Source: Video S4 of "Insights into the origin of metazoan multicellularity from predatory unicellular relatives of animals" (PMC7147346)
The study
The authors keep newly isolated unicellular holozoans, protists related to animals, in clonal laboratory cultures. They describe their cell forms, behaviour and life cycles by light and electron microscopy, to inform ideas on how animals arose.

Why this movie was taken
It is part of the basic light-microscopy description of one species, Syssomonas multiformis (clone Colp-12, from a freshwater pool in Vietnam). Live, untreated cells were observed at 22 °C. The culture also contains the bodonid flagellate Parabodo caudatus and the bacterium Pseudomonas fluorescens, so other small cells and particles may be in view. Imaging is differential interference contrast with a 63x water-immersion objective and an analog video camera. There is no fluorescent marker; the blue tone is not a label. Single panel with black side borders; no clock, scale bar or labels are seen in the first and last frames. Frame interval, playback speed and scale are not stated. It is unsure whether one cell is followed throughout or several clips are joined.

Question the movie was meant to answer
How do the outline, surface and flagellum of a Syssomonas cell behave over time, and does its form change or stay the same?

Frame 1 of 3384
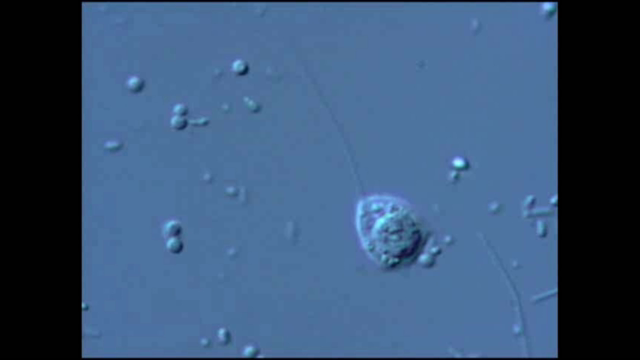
The subject is a live *Syssomonas* cell, a unicellular relative of animals that lacks a rigid wall in its motile stages, so membrane and cortex can reshape its outline. Published work describes a predator that engulfs other protists, Parabodo among them, and may also take bacteria. It moves between forms: a swimmer driven by one smooth, backward-trailing flagellum, a crawling amoeboflagellate, an amoeba without a flagellum, and a rounded cyst. In such cells, dynein sliding on axonemal microtubules bends the flagellum, and actin probably drives any pseudopodia. The movie asks whether this untreated cell keeps its form or changes it.

Here the cell is in a flagellate state. It is rounded but drawn to a corner at one end, where a single thin flagellum leaves and extends more than two cell lengths in a gentle, nearly straight curve. A flagellum this sharply resolved is probably beating little, though one frame cannot show that. The surface is smooth, without clear pseudopodia. A large granular sphere fills much of the cell opposite the flagellar corner, probably a food vacuole with digesting prey, although the nucleus is not excluded; small granules crowd the remaining cytoplasm. The rods and spheres around it are probably bacteria and other small particles, and the separate thread nearby has no visible owner.

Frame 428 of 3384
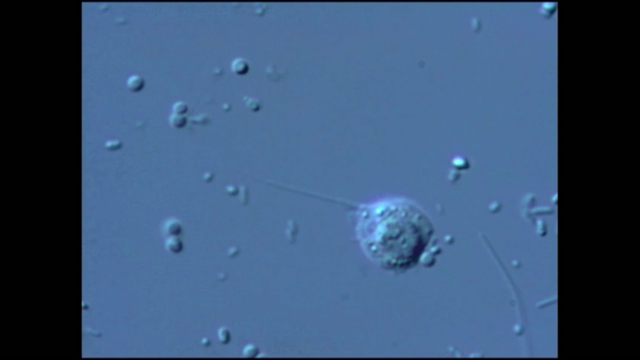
The cell begins to take in its flagellum while it relaxes its drawn-out flagellate shape and rounds up in place. A title early in the interval names this clip "Retraction of flagellum into the cell", and the frames agree: the exposed flagellum shortens from about 31 to 27 and then 20 µm, judged by a 10 µm bar. Its end is distinct at several focus levels, so tilt out of focus is not enough to explain the loss. Whether the axoneme is drawn in whole or dismantled as it shortens cannot be seen.

The flagellar corner flattens gradually into a nearly circular body about 15 µm across. Cortical actomyosin tension is probably redistributing as the support around the flagellar base loosens, though partial rotation of the cell could also hide the corner. Midway, the flagellar base thickens, as if cytoplasm were drawn out along it while the axoneme slides in.

Meanwhile the flagellum swings through a wide arc around its base, first one way, then further back toward the opposite side, and the cell does not travel, so this is not propulsive swimming. The margin, smooth before, now bears faint, fine irregularities near the flagellar base, possibly early short projections. The large granular sphere stays in place, with no sign of expulsion.

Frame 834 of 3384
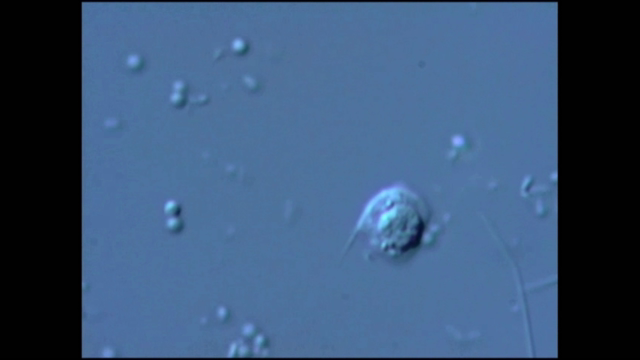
The cell keeps drawing in its flagellum and re-forms its drawn-out flagellar corner after a spell of staying nearly round, so the rounding I described earlier was reversible and not a steady loss of the flagellate shape. The exposed flagellum shortens further, from about 20 µm to 13, 11 and finally about 8 µm. The visible length flickers with focus, but even the longest view at each stage is shorter than the one before, which supports real retraction.

While the body hardly changes, the flagellum swings slowly onward in one direction. By the end it leaves almost tangentially, and the cell margin tapers smoothly into its base. Cytoplasm and cortex are probably being drawn along the base of the axoneme, or the proximal flagellum now lies against the cell surface on its way in. *Syssomonas* is known to lose its flagellum in more than one way before becoming an amoeba [PMC8061703]. Rotation of the cell could also help bring the corner back into profile.

The cell stays beside the same small particles. Its large granular sphere persists inside clearer cytoplasm, and only faint points mark the upper margin, too weak to call pseudopodia.

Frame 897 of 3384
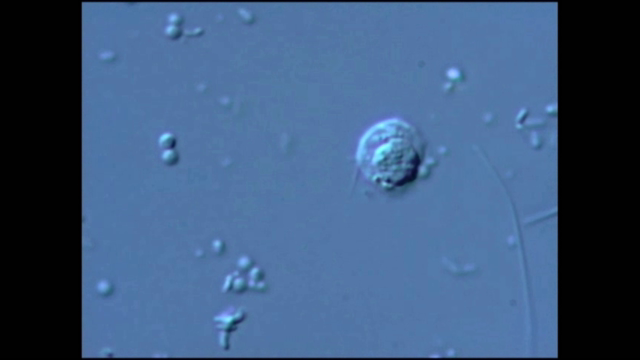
The cell loses its flagellar corner again and returns to an almost circular outline, so the corner comes and goes while retraction continues. The tapered shoulder along the flagellar base shrinks first, and the margin has closed into a smooth curve by mid-interval, with little change after that. Cytoplasm drawn along the proximal flagellum has probably been pulled back by cortical tension, or the flagellum has peeled off the surface it was lying against.

The flagellum is now only a short, faint stub of about 6 µm, down from about 8 µm, leaving the rounded margin at a steeper angle. The change within this interval is small enough for focus to matter, but it continues the steady shortening seen since the start, so the flagellum is probably still being drawn in. A very fine, short line beside its base could be an early filopodium, though it is barely resolved.

The cell has not swum: it and the neighbouring particles shift together as the stage moves. The large granular sphere stays in place, and the granules above it look rearranged, partly perhaps through refocusing.

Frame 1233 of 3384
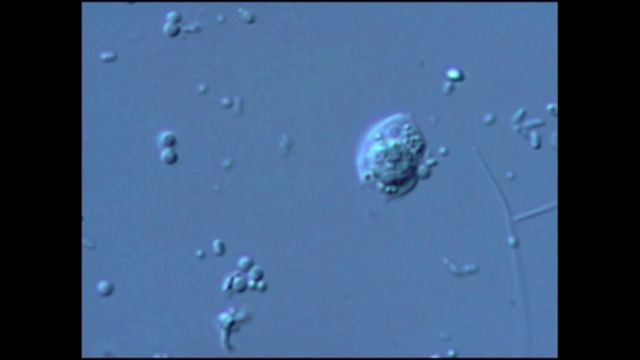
The cell finishes taking in its flagellum and passes into its amoeboid form, and an on-screen label now names this stage "Amoeba". The remaining stub shortens to about 3 µm beside a still round body, then is gone and does not reappear. As the last step of a long, steady shortening, this fits retraction into the cell, and no detached piece of flagellum is seen. The final step is abrupt, together with a small refocus and possibly a short skip in the movie, so the exact moment is not shown.

While the stub is still visible, a small corner rises on the opposite side of the cell, and from there a broad, pointed lobe now stretches out. The lobe soon peaks, then blunts while focus stays steady, so the late change is probably real remodelling. Actin assembly probably pushes this clear edge out, with cortical tension pulling it back. A smooth, clear lobe also appears beside the granular sphere at the other end, and tiny points mark the margin there, perhaps short filopodia.

The sphere stays inside, while a small round body, a vesicle or possibly the nucleus, is now visible above it. The cell has not crawled away from its neighbouring particles.

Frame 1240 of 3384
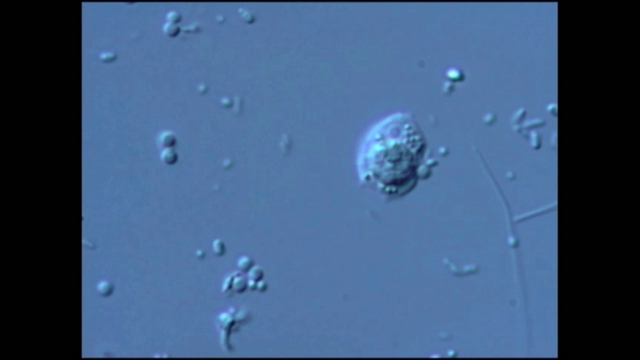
The cell holds its amoeboid form over these few frames. The broad clear lobe, the granular sphere and the short pointed projection at the opposite margin all keep their shape and place, and no flagellum returns. The earlier blunting of the lobe was therefore slow compared with this short interval. Actin-driven protrusion and cortical tension are probably close to balance at the edge, or turning over too slowly to show here.

The small round body in the clear cytoplasm neither swells nor collapses, so nothing yet marks it as a contractile vacuole. A vesicle or the nucleus both remain possible. The cell also keeps its position beside its neighbouring particles, showing no crawling. Just below it, a faint out-of-focus particle changes its apparent orientation slightly, probably a bacterium jostled by Brownian motion rather than anything the cell is doing.

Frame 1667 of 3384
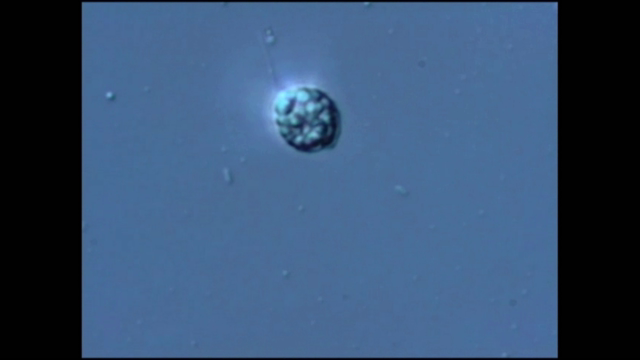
The movie now cuts to another field and probably another *Syssomonas* cell, so this is not the amoeba growing its flagellum back. An on-screen title names what follows "Flagellum convolution under the cell-body", a second way of putting the flagellum away. This cell is about 13 µm across and packed with rounded, refractile bodies, probably food vacuoles or reserve granules, and it carries one long flagellum.

The flagellum swings in one direction around a body that stays put. It first leaves beside a small clear bulge, then sweeps across to the adjacent side, disappears, and finally emerges faintly from the opposite margin. The bulge and the granule pattern barely shift, which argues against whole-cell rotation. The base probably stays near the bulge while the proximal flagellum passes beneath the body, as the title says. The part outside the margin falls from about 30 to 17 µm as the flagellum moves sideways, yet measured from the bulge it still spans roughly its initial 30 µm. The missing length is therefore probably hidden by the body and not lost, unlike the shortening of the first cell. Axonemal dynein probably drives this slow bending at the base. Any coil under the cell is not itself visible.

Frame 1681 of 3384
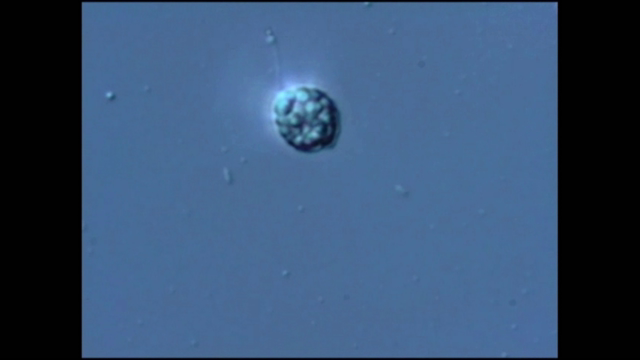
The flagellum is still bending slowly while the cell body stays rounded and in place. Its free part has swung by roughly ten degrees, toward the small particles near its visible end, and has gone from almost straight to gently curved. The shift is larger far from the cell than at the margin, as expected if dynein bends an axoneme anchored or held under the body, although passive drift of a limp flagellum would look similar. Contact with the particles is not resolved.

A brief refocus adds depth: the flagellum and the scattered bacteria blur and sharpen together, so they lie at about the same level. If those bacteria rest on the glass, the flagellum probably runs along it beneath the cell, which agrees with the convolution under the body that the title announced. The hidden part is still not visible, so its shape remains unknown.

The refractile inclusions return to the same arrangement once focus is restored, and the clear bulge persists, so neither the cytoplasm nor the cortex has visibly reorganised.

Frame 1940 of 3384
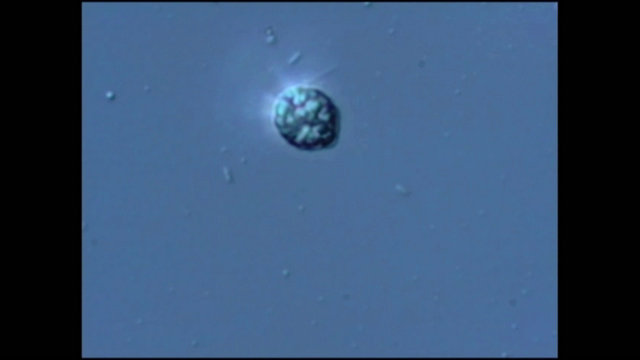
The flagellum keeps sweeping around a stationary body, in uneven steps: it swings by roughly 45 degrees and straightens early, then creeps only about another 20. The quick step could be the release of a bend if the tip had been caught near the particles, although those particles did not move. Otherwise, dynein is probably turning the axoneme about an anchored base. As it turns, its exit point shifts along the margin and its visible part shortens, as expected if the proximal part runs beneath the body; this still does not show retraction.

Faint fine rays now appear on the margin the flagellum has left. They may be early filopodia, but the optical halo there makes this tentative. The inclusions also look regrouped into smaller bodies, through cytoplasmic movement or a slight focus change. The clear bulge persists, so the whole cell has probably not rotated. A rod, probably a bacterium, has arrived near the flagellum without visible capture.

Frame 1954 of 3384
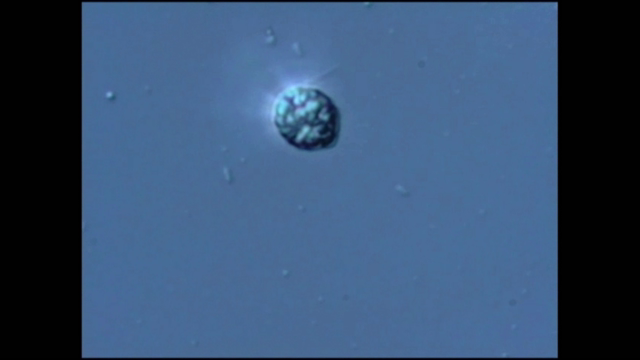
The cell holds its rounded flagellate state over these few frames: the body, the clear bulge and the flagellum's angle are unchanged, so the slow sweep has paused or is too slow to show here.

A brief change of focus shows its depth instead. At one level, a blunt ray, with perhaps a fainter one beside it, stands out from the margin the flagellum left earlier, while the bacteria vanish. This favours filopodia, probably actin-supported, projecting away from the bacteria's plane, although the halo could exaggerate them. At a nearer level, the flagellum stays visible while the bacteria blur, so this part may lie slightly off their plane. That weakens my earlier inference that it runs along the glass.

The inclusions change pattern with focus and then return, so the regrouping I noted before was probably optical. The nearby rod has turned by a large angle without moving far, so it is probably a free bacterium, neither stuck to the flagellum nor captured.

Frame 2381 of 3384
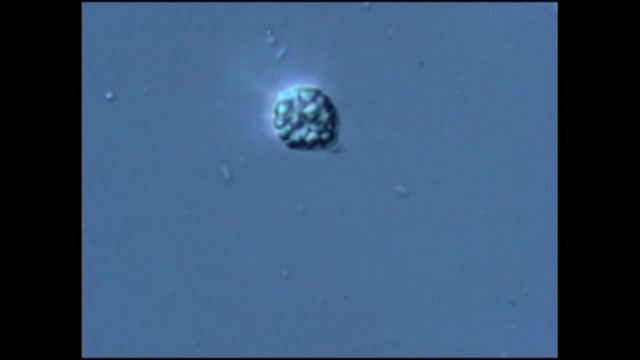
The cell tucks away the last visible part of its flagellum and begins to remodel its body, which fits a shift toward the amoeboid state. The flagellum keeps turning the same way, toward the side bearing the clear bulge, while its free part shortens from about 7 µm to a stub of 3–4 µm and then vanishes. It is still missing when the bacteria are sharp again, a level at which it was visible earlier, so focus alone is a weaker explanation. Since this clip began it has swept through nearly 290 degrees around a body that did not turn with it. Together with the title's "convolution under the cell-body", this makes winding beneath the cell the best reading. Some shortening may accompany it, and no coil is seen directly.

As the flagellum disappears, the cell's oblique oval outline fills out on the side away from the bulge and becomes rounder. The inclusions regroup, this time probably through real cytoplasmic flow or slight rotation as well as focus. Last, the bulge extends into a small, clear, pointed projection, probably an actin-driven pseudopodium, though part of the wound flagellum showing at the margin is possible. The cell has not crawled.

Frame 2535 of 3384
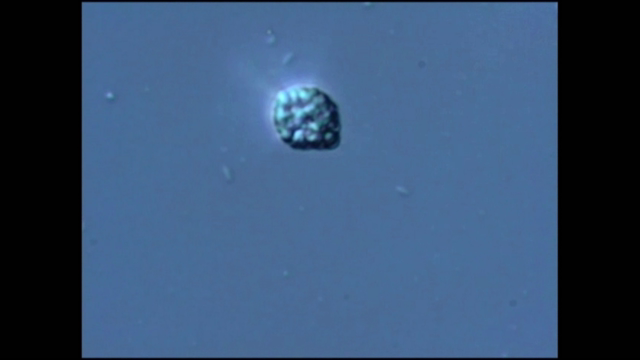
The cell converts its thin, clear projection into a broad, blunt corner, continuing the remodelling that began as the flagellum disappeared. The pointed tip shrinks first. The corner behind it then widens and fills with granular cytoplasm, and a small rounded inclusion comes to lie close to its edge. After that the outline holds almost steady. Actin probably opened the clear projection, and cortical tension then pushed inner cytoplasm into it; a slight roll of the body or the change in focus could contribute. This blunting into the body favours a pseudopodium over the flagellar remnant I left open.

No flagellum is resolved, but a faint hazy streak persists off the opposite margin. It may be an out-of-focus filopodium, the flagellum tilted out of focus, or just optical halo, so loss is still unproven. The inclusions look finer and more numerous, but this accompanies refocusing. The cell stays beside the same bacteria, so the new lobe has not produced crawling.

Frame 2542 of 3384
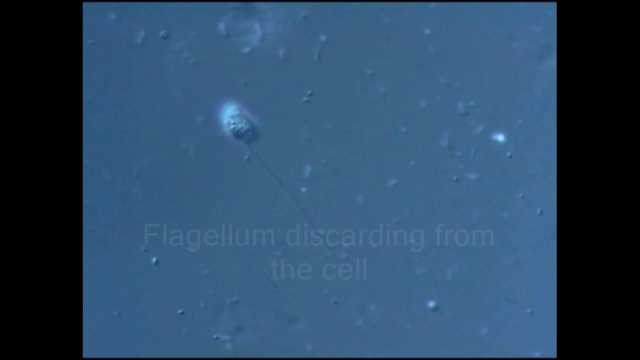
The movie cuts to another field, probably a different *Syssomonas*, so the previous cell is not followed further and its flagellum is not seen again. This cell is in a flagellate state, an oval body with one long, almost straight flagellum leaving one end and reaching about three body lengths. The on-screen title "Flagellum discarding from the cell" announces shedding, but the flagellum still joins the margin, with no visible gap or kink at its base.

Over the few frames after the cut, the flagellum keeps its line, with no beating wave, and the cell does not swim. Dynein-driven bending is probably weak or stopped, though so short a view could miss a slow movement. In *Chlamydomonas*, a calcium influx near the flagellar base triggers severing of the axoneme just beyond the transition zone [PMC5068960]. Whether *Syssomonas* uses similar machinery is a guess.

The titles so far name three different ways of giving up the flagellum: retraction in the first cell, convolution beneath the body in the second, and discarding here. This fits published work in which *Syssomonas* loses its flagellum in different modes before becoming an amoeba [PMC8061703].

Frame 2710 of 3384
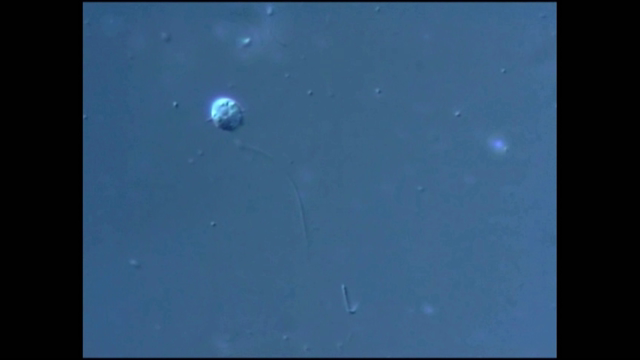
The cell sheds its flagellum almost whole and rounds up. The oval body shortens first, becoming nearly circular while refocusing hides much of the flagellum. When the flagellum is clear again it is bent into an arc, with a small hook at its proximal end still almost reaching the cell. A distinct gap then opens, up to about a third of a cell diameter, and the hook becomes a small thickened end.

The free piece keeps roughly its original length, which argues against resorption or coiling in this cell and places the break near the base. The hook may have been a last membrane link, and the thickening resealed membrane, a curled tip or attached cytoplasm; the exact moment of severing is not resolved. The detached flagellum shows no beating wave, and its curvature is probably passive.

Losing the flagellum outright would free the cell from its swimming apparatus, perhaps before amoeboid life. Tiny points on the rounded margin may be short filopodia, but no broad lobe has formed.

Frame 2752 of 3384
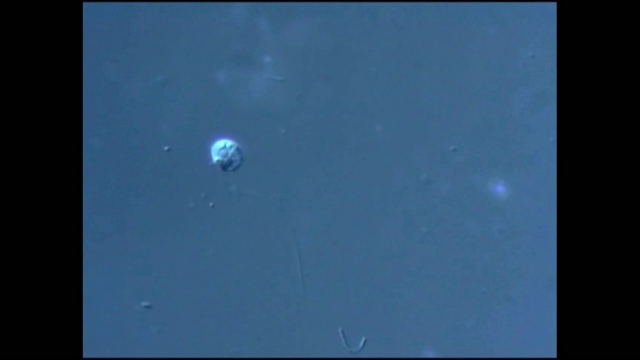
The shed flagellum moves a little farther from the cell, which stays round and shows no replacement. The gap widens from about 4.5 to about 7 µm, so the two are no longer joined. The cell, flagellum and nearby particles shift together as the stage moves, so that large shift is not swimming. Whenever the free piece is in focus it keeps its gentle arc without a beating wave, so slow drift or a relaxing hook, and not active swimming, probably opens the gap. Severed from the cytoplasm's ATP supply, its dynein is probably inactive, although the motor may already have been stopped before shedding. Its final fading comes with refocusing and does not show breakdown.

A short point on the cell margin, on the side away from the flagellum, keeps its place through the shift, which strengthens the filopodium reading for at least that one. No broad lobe forms, so shedding has not led to visible amoeboid spreading here. The rounded inclusions keep much the same arrangement, with a clear vesicle-like body among them. Nearby, an angled rod has curved into a U, probably a flexible bacterial chain bending or turning.

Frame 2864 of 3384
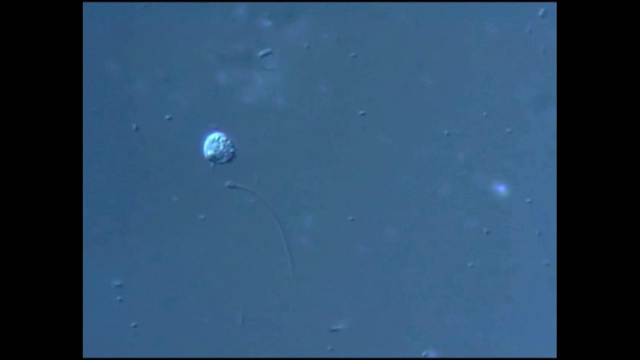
The shed flagellum persists as an intact, inactive thread, and the cell stays round without regrowing one. The flagellum returns at its full visible length once refocused, confirming that its earlier fading was not breakdown; a 10 µm bar puts it at roughly 45 µm, beside a cell about 12 µm across. It keeps its arc and drifts slowly with the cell across a gap of about 7 µm.

Its proximal end, first hooked, becomes a smoother rounded knob, as if the membrane had resealed around a curled axoneme tip or some carried cytoplasm, though a change of viewing angle could also do this.

In the cell, the central clear vesicle shows until late, then gives way to crowded granules as short points appear on the margin nearer the flagellum. Slight rolling with refocusing could explain both; otherwise new filopodia are probably forming and the vesicle may have emptied, so a contractile vacuole is possible but unproven. No broad amoeboid lobe appears.

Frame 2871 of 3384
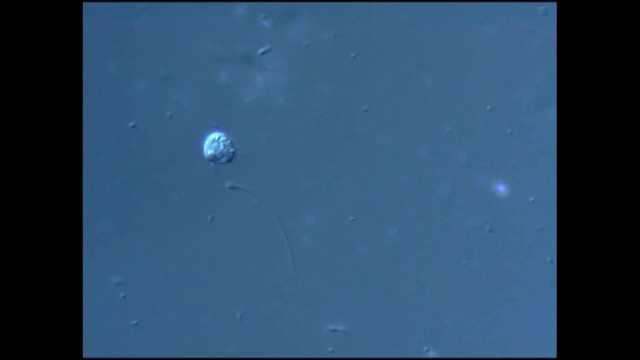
The cell and its shed flagellum stay essentially unchanged over these few frames: the cell remains round, and neither a new flagellum nor a broad amoeboid lobe appears. The short point on the margin nearest the flagellum and the crowded granules both persist, so they were not a momentary effect of focus. That modestly supports a filopodium, but the interval is too brief to show whether it is growing.

The flagellum keeps its arc and its rounded proximal knob, and the gap to the cell is steady. Only its far part shifts slightly, by perhaps 1–2 µm, with no travelling bend. Small particles nearby, probably bacteria, move by similar or larger amounts in different directions, and some fade from focus. Thermal jostling or local fluid movement is therefore enough to explain the flagellum's shift, without active dynein, although some bacteria may also be swimming weakly.

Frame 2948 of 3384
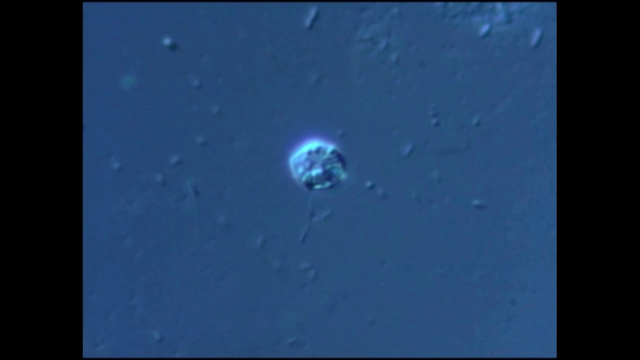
The movie cuts to another field, probably another *Syssomonas*, so it does not show the cell that shed its flagellum becoming amoeboid. The on-screen title names this stage "Amoeba", but the cell is compact, with no broad lobe, and it stays beside the same particles without crawling. An amoeboid state here therefore need not mean spreading or moving; cortical tension probably keeps the body rounded while actin supports only fine projections.

Short, fine rays stand out from one side of the margin at first, then fade as that side becomes slightly more angular. They are probably filopodia being withdrawn or tilting out of focus; thin, rather short filopodia are what published work describes for this amoeba [PMC8061703]. A much longer thread runs from near an adjacent part of the margin, about a quarter of the way round, toward a rod, with a second rod, probably a bacterium, beside it. The thread holds its line throughout. It may be a long filopodium touching or holding a bacterium, but a residual flagellum or a bacterial chain is also possible, and no rod is drawn in. The crowded inclusions shift only slightly.

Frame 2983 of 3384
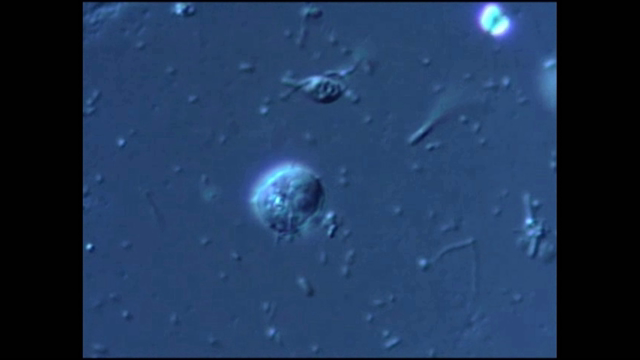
The movie cuts again, probably to another *Syssomonas*, so the earlier cell's long thread stays unidentified. This cell is rounded, about 1.3 times as wide as the last if magnification is unchanged, with no flagellum in view. Short, fine spikes stand on several parts of its margin, and some lines appear to continue over the body. Their persistence strengthens the filopodium reading, with thin actin bundles probably holding the membrane out against cortical tension. Whether they sense, anchor or catch prey is not shown.

The cell neither crawls nor spreads. The spikes near the granular side look shorter by the end, but a focus change could explain that. A large, smooth round body, briefly showing a central spot, may be the nucleus with its nucleolus, though a vacuole is possible. A bacterial clump lies against or very near the margin without being engulfed.

A bright two-lobed body drifts into the field, perhaps paired cells or cysts; its identity and any division are unproven.

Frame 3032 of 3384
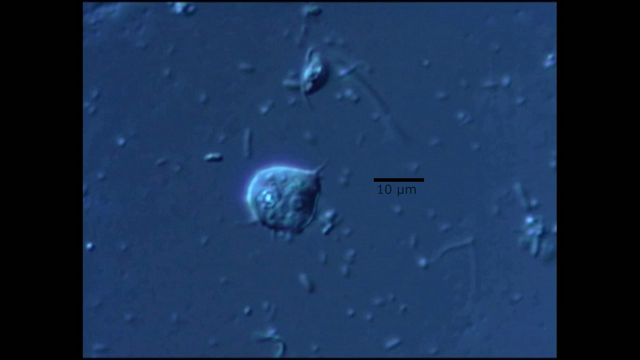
The amoeboid cell appears first as a rounded cell with short points and then, after a jump in the movie, with a pointed corner tipped by a fine thread about 3–4 µm long, beside the margin where a tiny point stood before. The surroundings show the jump: several rods, the smaller neighbouring cell and the illumination all change at once, although the fixed particles stay the same, so this is the same field and very probably the same cell. The corner's growth itself is therefore not seen. Actin probably bundles within the thread, while cortex and cytoplasm are drawn into its base, flattening the adjoining margin; a regrowing flagellum is not excluded.

Before the jump the outline is steady, apart from a brief refocus onto a circular, granule-packed level. After it, a second fine line lies at the opposite margin, while the nearby bacterial clump remains unengulfed. The cell, about 14 µm wide, has not crawled. A round body with a central spot is visible again, modestly strengthening the nucleus-and-nucleolus reading.

The smaller cell nearby, probably the prey flagellate *Parabodo*, lies at a new angle, untouched. A long faint thread beside it may be its flagellum or a bacterial chain. No feeding is shown.

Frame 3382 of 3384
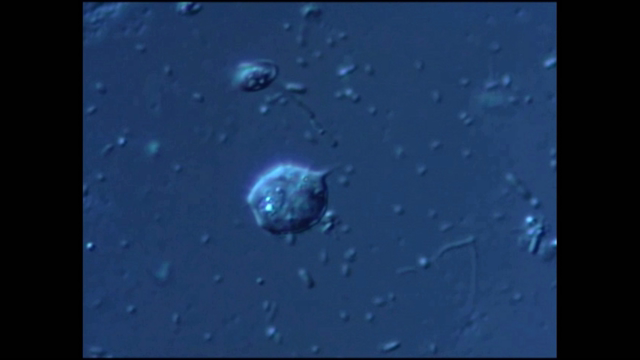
The cell withdraws its pointed corner and then builds one again at nearly the same margin, so this protrusion is reversible. The thread and its base shrink gradually, leaving a nearly round cell whose upper margin bears several small points. A short, blunt projection then rises among them and sharpens into a tapered corner with a fine thread. All this happens in continuous footage, so the return does not rest on a skip in the movie. Cortical tension probably pulls the corner back before actin assembly re-extends it, although slight rolling or refocusing could contribute.

The movie then jumps within the same field. Afterwards the body is wider, about 16 instead of 14 µm, its opposite side is angular, and the corner carries a thread about 3–4 µm long; the spreading itself is not seen. Withdrawal and return at this length favour a pseudopodium with a filopodial tip over a regrowing flagellum.

The cell stays beside the unengulfed bacterial clump, so it changes form without crawling or visibly feeding. The probable *Parabodo* ends about 10 µm away from where it was, untouched, with much of that move falling in the jump. The long thread beside it shifts the same way, suggesting attachment, but looks beaded once in focus, so a bacterial chain or altered flagellum remains possible.

